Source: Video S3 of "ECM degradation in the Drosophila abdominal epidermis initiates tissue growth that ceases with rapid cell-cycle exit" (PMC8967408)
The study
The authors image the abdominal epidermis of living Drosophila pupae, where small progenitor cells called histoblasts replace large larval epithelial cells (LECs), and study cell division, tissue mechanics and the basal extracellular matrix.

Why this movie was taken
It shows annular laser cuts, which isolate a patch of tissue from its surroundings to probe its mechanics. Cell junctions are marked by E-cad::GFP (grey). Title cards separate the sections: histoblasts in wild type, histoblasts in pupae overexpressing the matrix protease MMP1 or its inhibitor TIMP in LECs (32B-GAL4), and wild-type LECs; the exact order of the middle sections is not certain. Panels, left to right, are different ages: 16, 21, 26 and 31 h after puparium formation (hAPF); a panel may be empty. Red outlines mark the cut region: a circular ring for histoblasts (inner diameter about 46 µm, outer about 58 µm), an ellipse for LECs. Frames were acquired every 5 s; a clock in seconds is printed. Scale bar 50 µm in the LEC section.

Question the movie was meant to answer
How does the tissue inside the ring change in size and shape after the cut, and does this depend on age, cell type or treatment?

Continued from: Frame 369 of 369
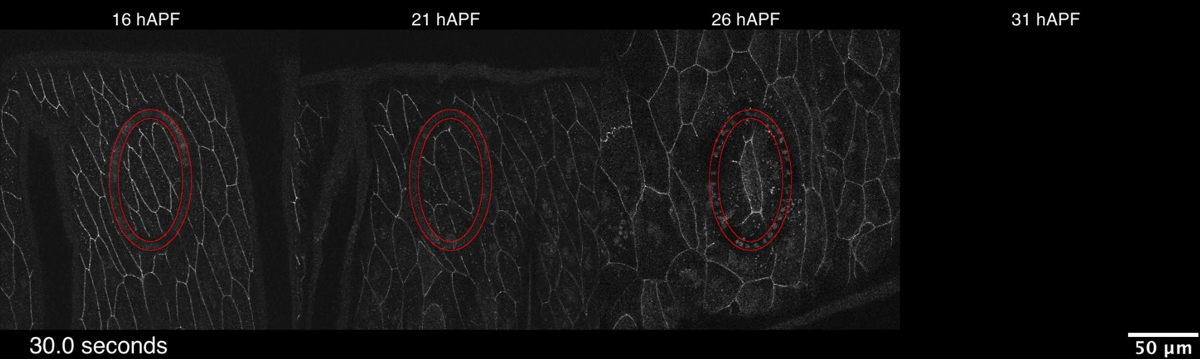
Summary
The abdominal epidermis is held in shape by junctional tension within the sheet and by anchorage to the basal matrix. Cutting a ring removes the lateral connections, so the island moves toward a balance between its contractility, cell resistance and anchorage. Older wild-type histoblasts recoiled faster and further: the 31 hAPF island lost over half its area, mostly within 60 s, and the 26 hAPF island about half in 180 s, while the 16 and 21 hAPF islands crept in by about 30% and 17% over five to six minutes. The response partly reversed: the 26 hAPF island re-spread by a quarter from its minimum, and the 31 hAPF hole narrowed from about 77 to 69 µm. With MMP, the 21 hAPF island shrank twice as much as in wild type, mostly within 115 s, then partly re-spread; the 16 hAPF island shrank no more than wild type. With TIMP, recoil was about 4%, over by 30 s and stable to 650 s. LECs moved little at 16 and 21 hAPF, but the cell isolated at 26 hAPF shrank in two steps to under half its area. These results fit a matrix that resists deformation and is normally loosened by MMP activity.

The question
Partly answered. Recoil depends on age: in wild type (frames 37–101), islands shrink fastest and most at 26 and 31 hAPF, although 16 hAPF shrinks more than 21. It depends on treatment: MMP doubles shrinkage at 21 hAPF but not at 16 or 31 (frames 137–201), while TIMP nearly abolishes it at 26 hAPF (frames 238–302). LECs also recoil more at 26 hAPF (frames 340–369), but a different cut shape and a 30 s record prevent direct comparison with histoblasts. Shape change is mostly modest; the MMP 31 hAPF island and the 26 hAPF LEC shrink unequally along their two axes. Each condition shows one pupa, the matrix is unlabelled, and TIMP lacks 21 and 31 hAPF, so anchorage and tension are not fully separated. Other movies of the study show collagen IV breaking into scattered clumps between 16 and 24 hAPF and histoblast myosin falling with age, which favours lost anchorage over rising tension.

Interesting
1. TIMP nests stay small at 26 hAPF, with narrow, distorted apices amid intact LECs, and cover about the same area as at 16 hAPF. Matrix turnover may be needed for division as well as spreading; the authors report no divisions in TIMP pupae. The confinement is clear; whether mechanics or another signal stops growth is uncertain. Test: label the matrix, remove it locally beneath TIMP nests, and separately block LEC loss.

2. The 26 hAPF LEC shrinks in two steps separated by a pause, and only the first moves the tissue outside. The first looks like tension release, the second like contraction within the cell. Confidence is moderate in the two steps and low in the cause, as it is one cell with wrecked neighbours. Test: image calcium and myosin during the cut, with and without Rho-kinase inhibition.

3. The wild-type 26 hAPF island re-spreads and the 31 hAPF hole narrows, yet no gap closes within about eleven minutes. The changes are clear in these pupae; they could be relaxing contractility, spreading edges or early repair, and confidence in any one is low. Test: image myosin and actin for an hour after the cut in several pupae.

